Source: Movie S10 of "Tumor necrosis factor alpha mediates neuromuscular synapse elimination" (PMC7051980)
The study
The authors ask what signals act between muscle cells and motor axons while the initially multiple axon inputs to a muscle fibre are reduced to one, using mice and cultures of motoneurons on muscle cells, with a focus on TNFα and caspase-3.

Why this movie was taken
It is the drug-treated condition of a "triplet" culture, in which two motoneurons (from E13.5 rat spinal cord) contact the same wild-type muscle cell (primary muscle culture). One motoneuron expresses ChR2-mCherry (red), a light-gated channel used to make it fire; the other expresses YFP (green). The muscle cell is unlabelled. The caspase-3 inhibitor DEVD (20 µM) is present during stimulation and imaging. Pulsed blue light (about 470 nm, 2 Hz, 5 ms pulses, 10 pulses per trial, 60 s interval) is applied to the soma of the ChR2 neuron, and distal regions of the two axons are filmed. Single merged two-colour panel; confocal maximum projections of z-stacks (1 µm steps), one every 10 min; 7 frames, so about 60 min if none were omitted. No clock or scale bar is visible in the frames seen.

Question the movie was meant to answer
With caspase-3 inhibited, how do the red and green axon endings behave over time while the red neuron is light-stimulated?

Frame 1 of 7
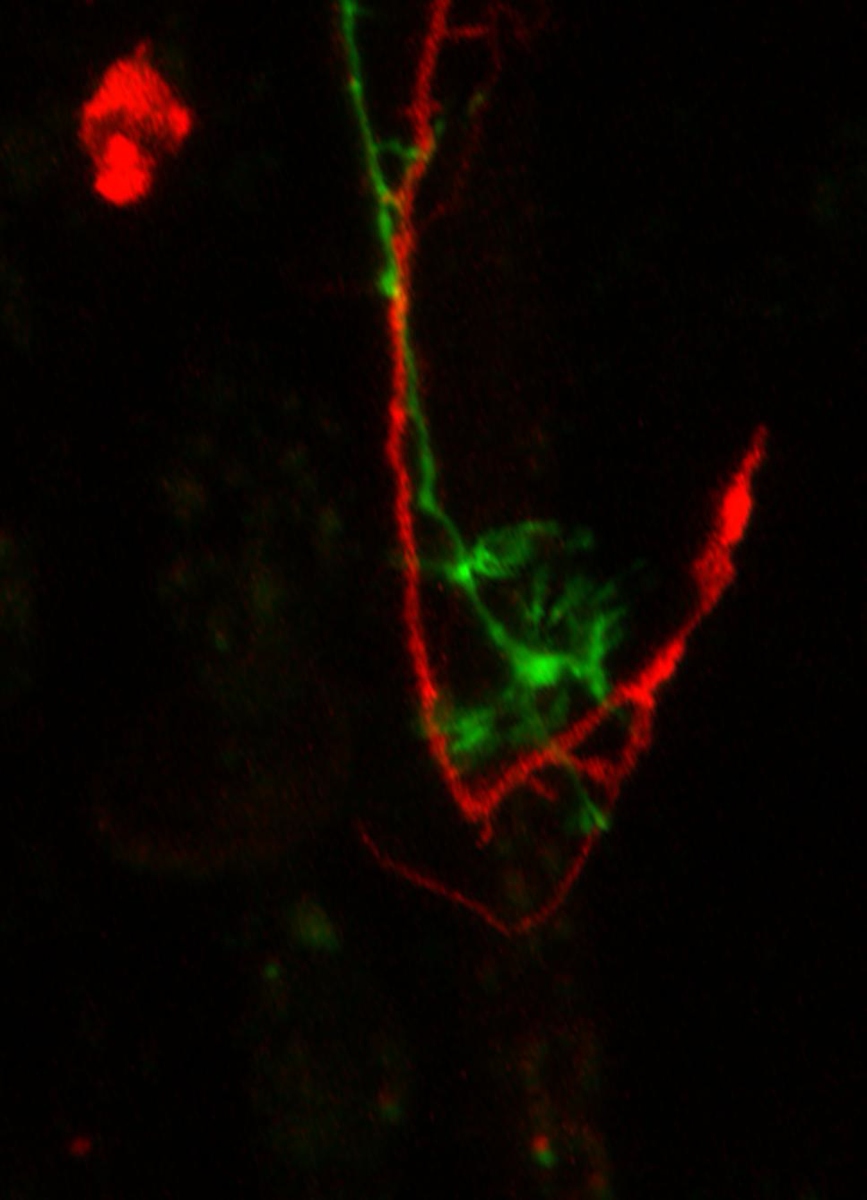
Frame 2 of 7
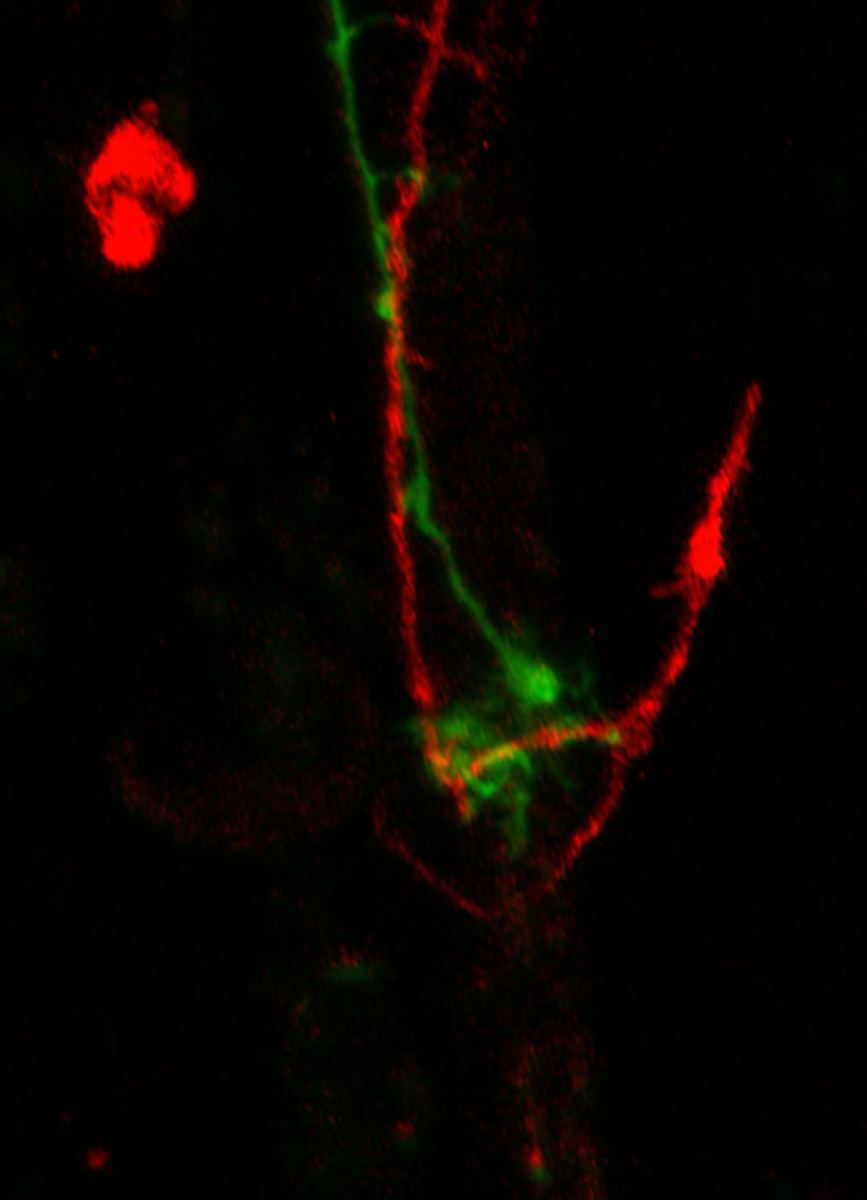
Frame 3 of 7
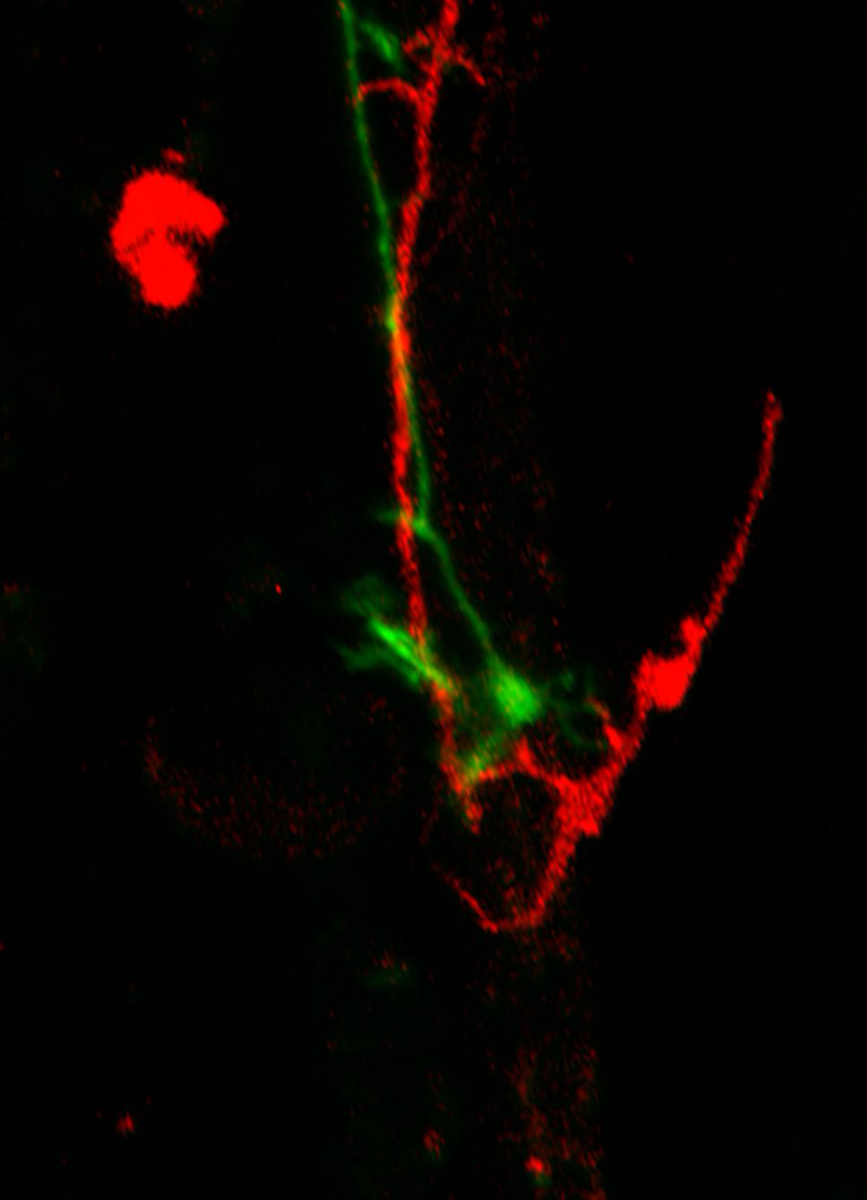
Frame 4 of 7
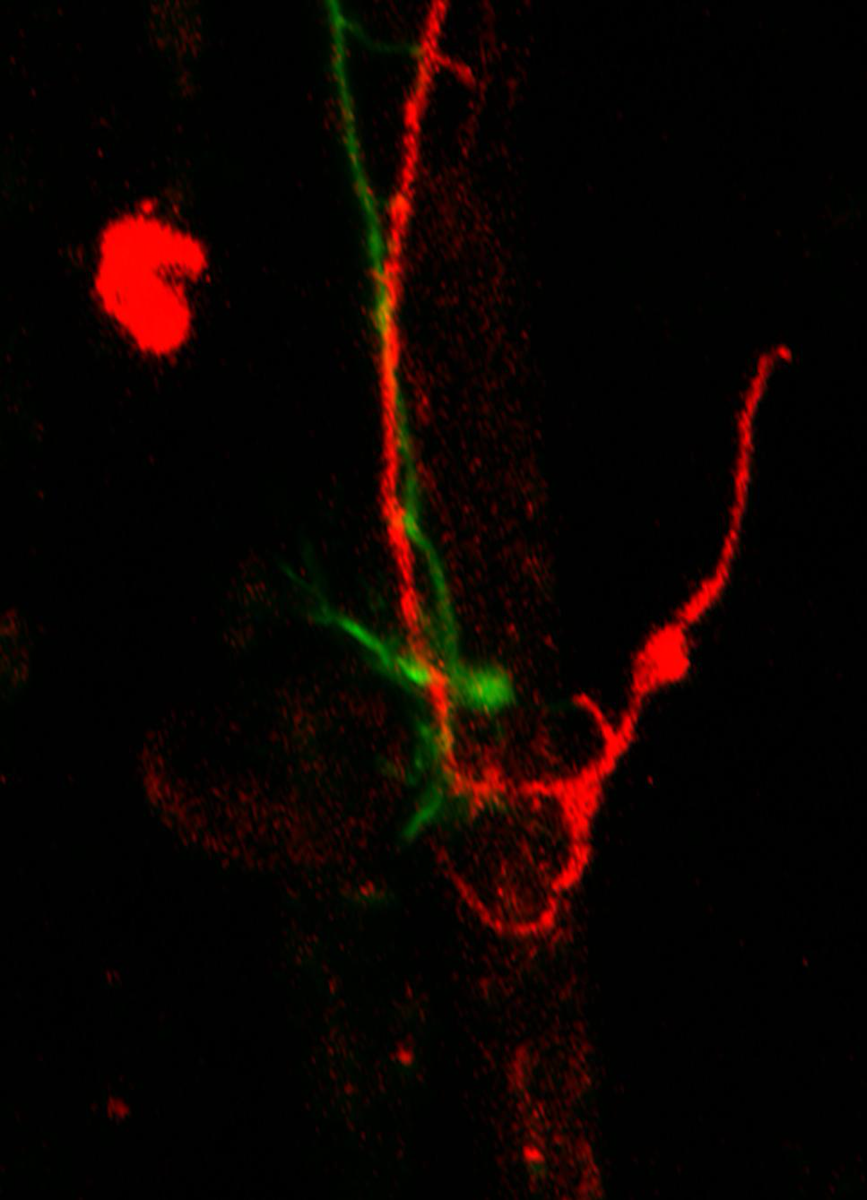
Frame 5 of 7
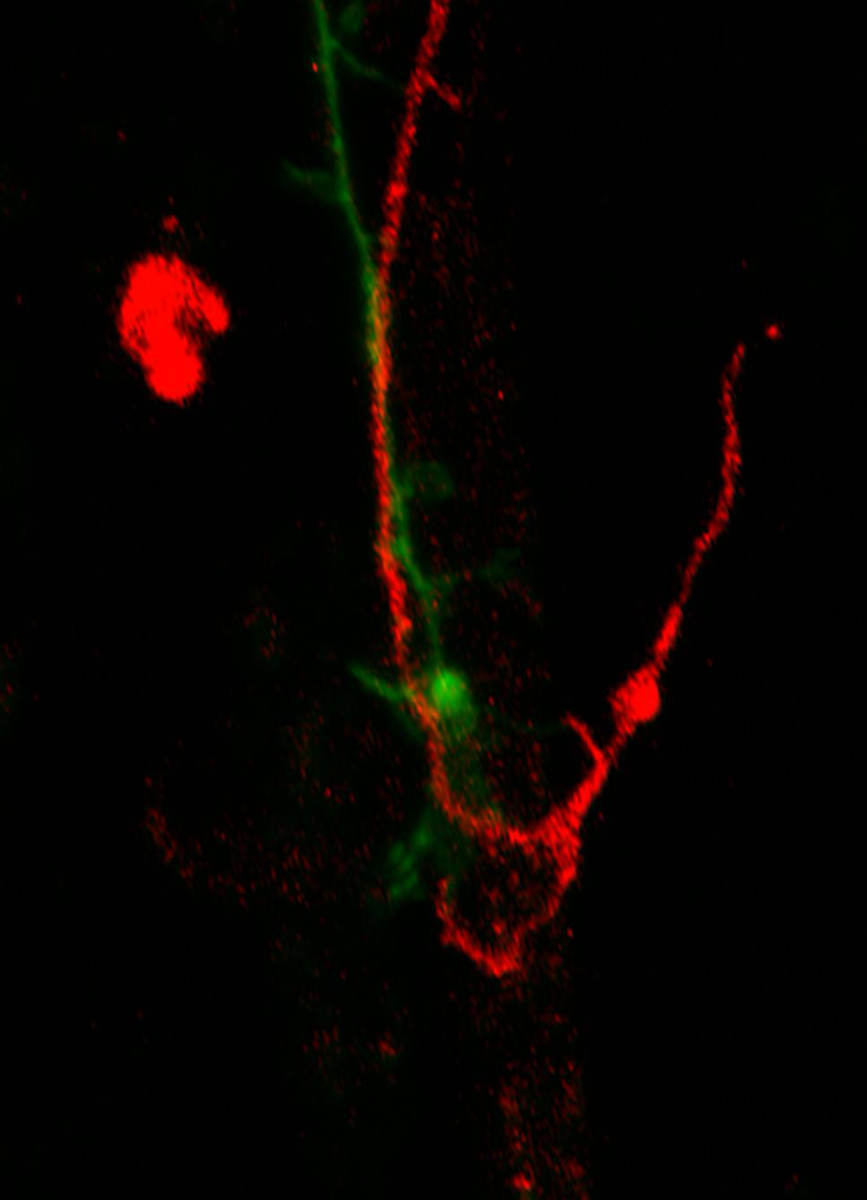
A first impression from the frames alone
The shafts zip together distally while they unzip upstream, so the contact zone slides toward the endings. Seen: in frame 1 the YFP shaft leaves the ChR2 axon well above the bend and crosses open space to its arbor. By frames 4-7 it hugs the ChR2 axon almost to the swelling. Over the same period the upstream meeting point moves distally, clearly already between frames 1 and 3 when the bend and lower loop barely move. Established: axon shafts can zip and unzip by a balance of adhesion and tension, changing network shape without growth cone decisions. Inference: the sideways move of the YFP swelling toward its competitor may be passive, driven by shaft adhesion and tension. This could also help keep the YFP ending in place, offering a mechanical alternative to a direct DEVD effect on dismantling.

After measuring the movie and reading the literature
Nerve fibres draw together as one ending swings
In one hour of one drug-treated culture, one motor nerve ending swung over to a neighbouring fibre so that the two ran closely side by side for longer, while their apparent coming apart further back was mostly movement of the whole picture.

Two motor axons, ChR2 (red) and YFP (green), lie on one muscle cell in DEVD. The first reader saw the shafts zip together near the endings and unzip upstream, and proposed that the shafts pull the YFP ending sideways. This is one pair in one movie.

The tests that went against it come first. The upstream unzipping is drift. The fork descends 67-80 px on screen, but the muscle texture and a red twig beside it descend 105-110 px. With local, row-dependent correction the fork ends 22-44 px upstream of its starting place in 8 of 8 settings. There is no sliding contact zone.

The distal half is real as geometry: close apposition reaches 104-136 px further towards the ending in 8 of 8 settings. Whether it is zippering is another matter. If I take the frame-1 shape and merely shrink it by the amount that the ending-side separation shrank, I get the frame-7 separations or smaller ones at 5 of 6 rows. Adhesion is not needed. Only rows 410-450 close more than the swing predicts after frame 4, by 3-10 px, which is within my position error.

The sequence favours the ending as leader. Between frames 1 and 2 the YFP arbor shifts towards the red axon at 5 of 5 thresholds, while the swelling stays about 120 px from the red shaft. In frames 3-4 the arbor crosses that shaft and the swelling follows to 49 px. One measurement disagrees: at the loosest contact threshold, the shaft's departure point jumps 75-79 px before the swelling moves. Traction, adhesion and tension are inferences; the projection hides depth, and sampling is every 10 min.

The pattern is not shown to repeat. In S7 registration failed, in S9 the narrowing is mainly one early step with unresolved drift, and S8 is too small: 0 of 3. A role in sparing the YFP ending under DEVD is therefore untested. In S7 the shafts look bundled from the start, yet the paper reports retraction.

The paper prints these frames in Fig. 5d and plots ending displacement in Fig. 5e; its relevant text and supplement text do not mention shaft contact. The images of Fig. S8 could not be opened. The nearest paper that I opened, PMC5478281, demonstrates true zippering in olfactory axons by manipulation. What is left here is one uncontrolled example on muscle, mainly a caution to measure such movies against local landmarks.

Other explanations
1. Ending-led swing followed by a little real adhesive zippering, 0.25. For: rows 410-450 close 3-10 px beyond the swing in frames 5-7; the fork also creeps 22-44 px upstream, as zippering would give. Against: rows 490-610 show no such excess; sizes are near the error.

2. Passive zippering by adhesion and tension drags the ending (the reader's view), 0.1. For: 28 px threshold jump in frames 1-2. Against: arbor moves first; final separations are not smaller than a simple swing predicts at 5 of 6 rows.

3. True sliding of the contact zone with upstream unzipping, 0.05. Against: 8 of 8 locally corrected settings show no downstream fork movement.

4. Display artefact: the brighter YFP shaft in frames 6-7 makes more yellow, under 0.05. Against: ridge centres were measured, and the trend starts earlier.

5. Zippering keeps the YFP ending in place under DEVD: untested. In S7, without DEVD, shafts are already bundled in frame 1 by eye, yet the paper reports YFP retraction there. One culture per condition cannot decide it.

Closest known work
PMC5478281 (opened in passages), eLife 2017, axon shaft zippering in mouse olfactory explants. Same: two shafts come to lie together over a longer segment; side protrusions attach to nearby axons and pull; crossings are distinguished from zippers. Differs: olfactory axons on a flat substrate without muscle, stimulation or drug; zippering there happens without direct growth-cone involvement and was tied to adhesion and tension by manipulation, which is lacking here. Its digest also gives the general view that growth cones control bundling by latching on to a neighbouring shaft, closest to what I see. Left as new: only one example on a muscle cell.

PMC4699001 (abstract opening only): earlier conference abstract on the same olfactory zippers.

PMC3383738 (abstract opening only): laser removal of a competing input at the neuromuscular junction in vivo; about endings, not shafts.

No motor-axon-on-muscle case appeared in five searches of open titles and abstracts.

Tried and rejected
My first reading, that late adhesion clearly closes the distal shafts and that a flat separation profile rules out simple geometry, was dropped after the scaling test. My claim that shafts in S7 and S9 converge further was withdrawn after measurement: S7 registration failed (correlations about 0.5, a 100 px jump) and S9 landmarks disagree. The red body at top left moves about 250 px and was rejected as a drift reference. Automatic speck and lowest-red-point searches failed and were not used. Horizontal separation slightly overstates perpendicular distance.

